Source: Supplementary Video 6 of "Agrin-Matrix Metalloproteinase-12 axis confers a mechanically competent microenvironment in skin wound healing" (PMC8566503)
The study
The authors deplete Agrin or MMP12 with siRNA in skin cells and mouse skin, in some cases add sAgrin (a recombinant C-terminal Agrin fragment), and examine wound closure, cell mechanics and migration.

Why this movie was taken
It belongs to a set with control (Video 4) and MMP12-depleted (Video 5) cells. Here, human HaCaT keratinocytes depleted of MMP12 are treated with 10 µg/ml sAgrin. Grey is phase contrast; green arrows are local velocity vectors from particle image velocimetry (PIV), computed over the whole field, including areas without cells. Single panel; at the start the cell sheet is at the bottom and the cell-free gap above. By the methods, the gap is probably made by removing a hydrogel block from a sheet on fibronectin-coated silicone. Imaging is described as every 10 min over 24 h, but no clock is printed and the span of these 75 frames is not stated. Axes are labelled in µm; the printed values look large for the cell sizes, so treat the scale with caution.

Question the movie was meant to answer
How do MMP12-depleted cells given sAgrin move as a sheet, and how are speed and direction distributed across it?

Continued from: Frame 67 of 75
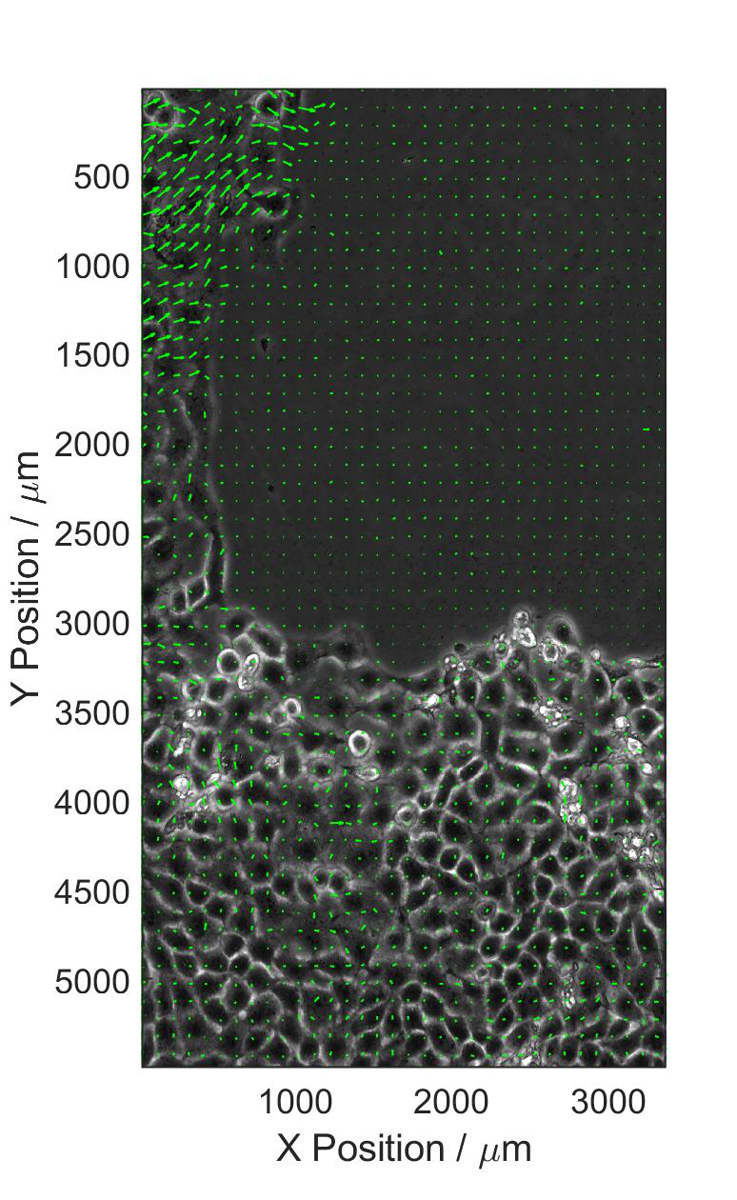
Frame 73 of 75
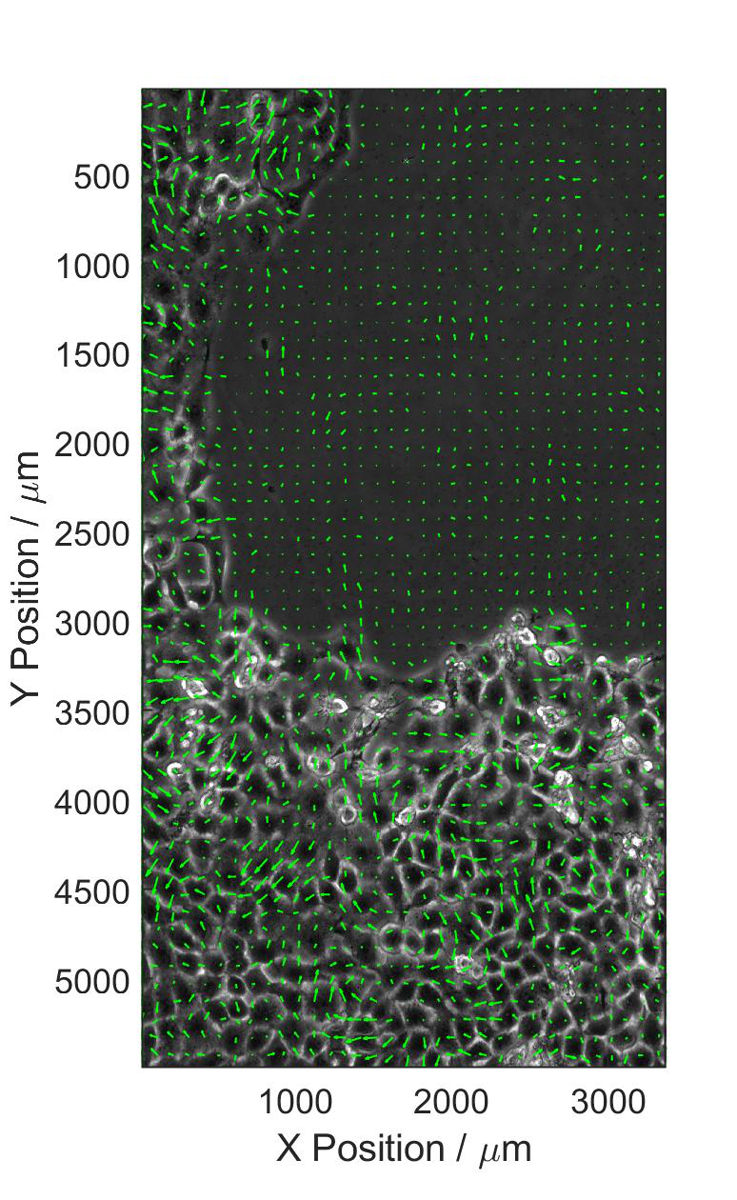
The edge stream keeps widening its head as a cohesive unit. Its outer border moved another cell width or two into open substrate, and its cells turned from oblique to nearly straight outward, as flank-led traction would produce. The advance still runs between frames 72 and 73 at about the pace of the preceding step. The arrows drawn on this frame conflict and lengthen everywhere, including the empty gap, where no cell can move; they are tracking failures, not a loss of coordination.

Turnover reaches the stream as well. A rounded stalk cell became two cells that began to flatten, consistent with division. A rounded cell at the head's lower flank also looked paired one frame later, but then became a cluster of lobed, refractile bodies, suggesting blebbing or death, perhaps after a faulty division.

The main sheet has not been recruited: its margin is unchanged, and the tissue behind it has become very slow. Behind the concave margin, two neighbouring rounded cells became lobed and collapsed into refractile remains, suggesting death, while a deeper rounded pair suggests continuing division.

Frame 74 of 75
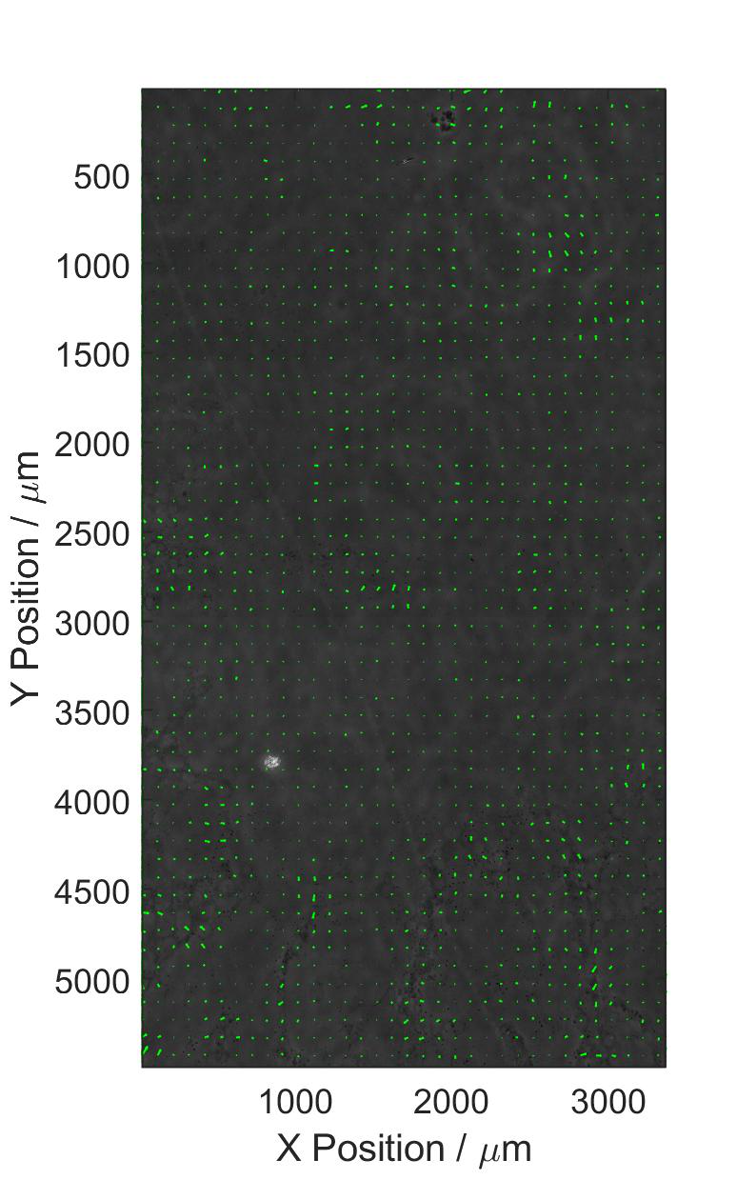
The cell sheet is gone: within one frame, the main sheet and the edge stream have both vanished, leaving faint dark, granular tracks, mostly on substrate the sheet had covered, and the refractile body that has stayed in one place since frame 1. That fixed body shows this is still the same field, and that it is debris lying there rather than a surviving cell. Migration cannot clear a field this fast, and the scattered deaths seen earlier would have left remains behind. The cells were therefore probably detached on purpose, for example with trypsin or detergent, to image relaxed silicone as a force-free reference for traction measurements. Other movies of this paper, including the control, also contain cell-free frames of the same kind, which supports a routine step over spontaneous peeling. The tracks could be matrix, adhesion residue or loose debris.

The few short vectors, several along these tracks, report no cell motion. Each frame's arrows come from comparison with the next image, so the arrows drawn over the last cell-bearing frame were computed against this empty field.

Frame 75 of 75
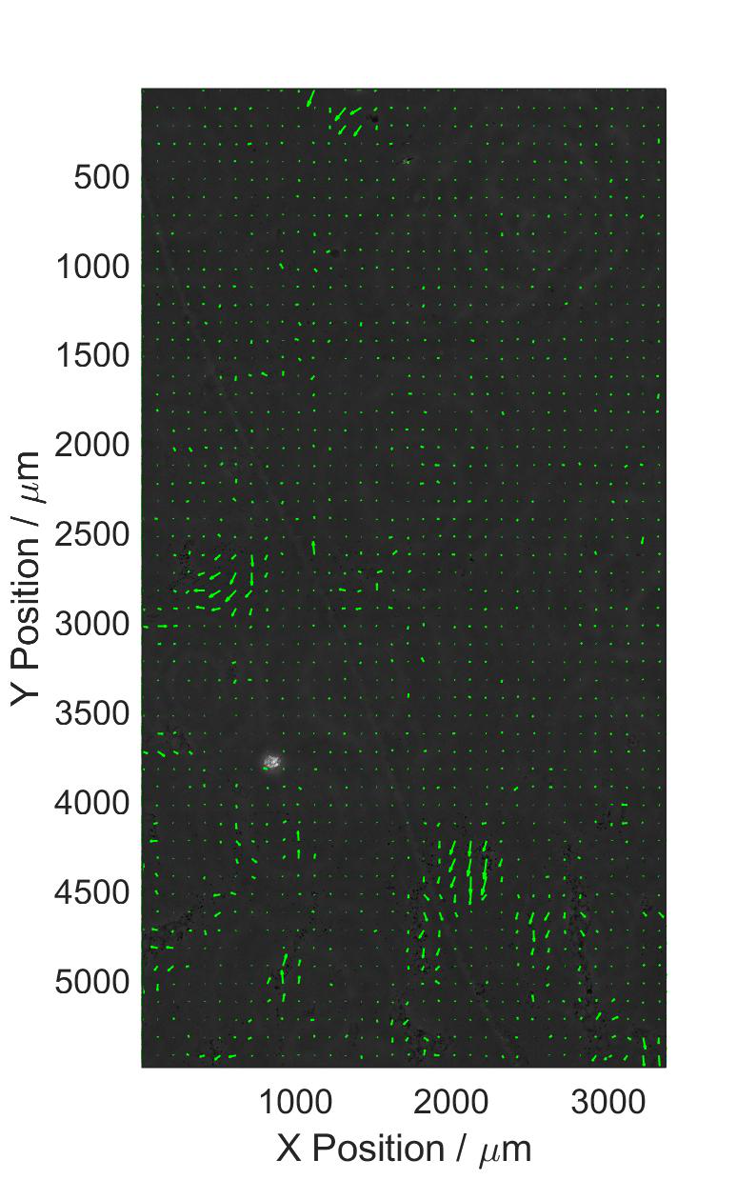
The substrate stays cell-free, so the sheet's loss was not a one-frame glitch, and no migration remains to describe. The fixed refractile body holds its place, but several granular tracks shift or change outline around it. That argues against anchored matrix or adhesion residue; some are probably loose debris, perhaps from detached cells, drifting in fluid. The longer vectors cluster near some of these tracks, so they probably report moving debris or mismatches rather than cell movement or uniform substrate recoil.

Before detachment, these MMP12-depleted, sAgrin-treated keratinocytes could migrate collectively: the edge stream advanced many cell lengths with aligned rows. The main front gained little, however, and deep flow changed direction without reaching it. Motility and coupling were therefore present, but gap-directed polarity was not shared across the sheet. In the control movie a broad front crosses most of its field, whereas the MMP12-depleted sheet without sAgrin stays nearly in place and packs tighter. The main sheet here resembles the latter; the edge stream is the feature that goes beyond it, in one field of each.

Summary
HaCaT keratinocytes close gaps as a sheet when margin cells pull on the substrate and junctions pass that tension to followers. Here that chain worked only locally. The margin was smooth at frame 1, formed two shallow lobes by frames 11–21, each gaining about one cell length, and then barely moved. From about frame 27, cells at the field edge invaded as a long, aligned stream, possibly a finger centred outside the field, which travelled at least seven times as far as the main front. It spread into a broad head by frame 54, briefly lost coordination, recovered, and was still widening when the cells were last seen at frame 73. Deep cells moved sideways, veered gapward around frame 15, moved mainly away from the gap from about frames 19 to 37, and turned gapward from about frame 41 to 60, without carrying the margin along. The sheet slowed throughout: mean displacement per frame fell about threefold deep in the tissue and about fourfold at the main margin. Rounded cells yielded daughter pairs or became lobed remains, while large, elongated cells gave way to small, tightly packed ones. At frame 74 the cells were gone, probably detached deliberately. A fixed refractile body shows it is the same field. Real times are unknown.

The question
MMP12-depleted cells given sAgrin did not move as one sheet. Fast, aligned motion was concentrated in the edge stream: mainly oblique at its tip and forward along its body in frames 43–48, then oblique and outward in the head by frame 67. The main margin became nearly still, and deep motion stayed slow and often pointed the wrong way. Arrow length cannot be compared between frames, because the drawn scale varies more than threefold; direction and relative speed within a frame are sound, and the slowdown above was measured from the images themselves. Arrows in frames 73–75 should be excluded. In Video 4 control cells advance as a broad front across most of the field. In Video 5, MMP12-depleted cells without sAgrin stall, pack and round much as the main sheet does here, with only a small protrusion at one field edge. In Video 3, Agrin-depleted cells given sAgrin advance as a broad front. So in this field sAgrin did not restore sheet-wide advance to MMP12-depleted cells; whether it promoted the edge stream cannot be told from single fields.

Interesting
First, one stream invaded beside a nearly static margin. Leaders may differ in knockdown, sAgrin response or adhesion, or may come from a neighbouring margin; in other epithelia, followers can pull future leaders into that role (PMC6110746). The contrast is certain, its cause unknown. Wider fields with MMP12 staining, traction maps and leader-cell ablation would test this.

Second, deep flow reversed as a body, first away from the gap and then toward it, yet hardly crossed the quiet middle rows. Velocity waves travel backward from the front in MDCK strips (PMC5990758); here a patch of gapward flow shifted toward the front and died, but one cycle in a field open at its sides cannot establish a wave. Strong adhesion, crowding or poor polarity might block force transmission. Monolayer stress and E-cadherin imaging, plus local junction or myosin perturbation, would test it.

Third, the sheet became denser and slower without advancing, while divisions and apparent deaths continued. In MDCK sheets division raises density and promotes jamming (PMC5990758), so crowding may slow the tissue and drive cell loss, but failed mitosis, siRNA toxicity or stress could too. Slowing and compaction are clear; their cause and the deaths are less certain. Nuclear tracking with caspase and membrane-integrity reporters, with and without mitotic block and across control, knockdown and sAgrin conditions, would separate these.

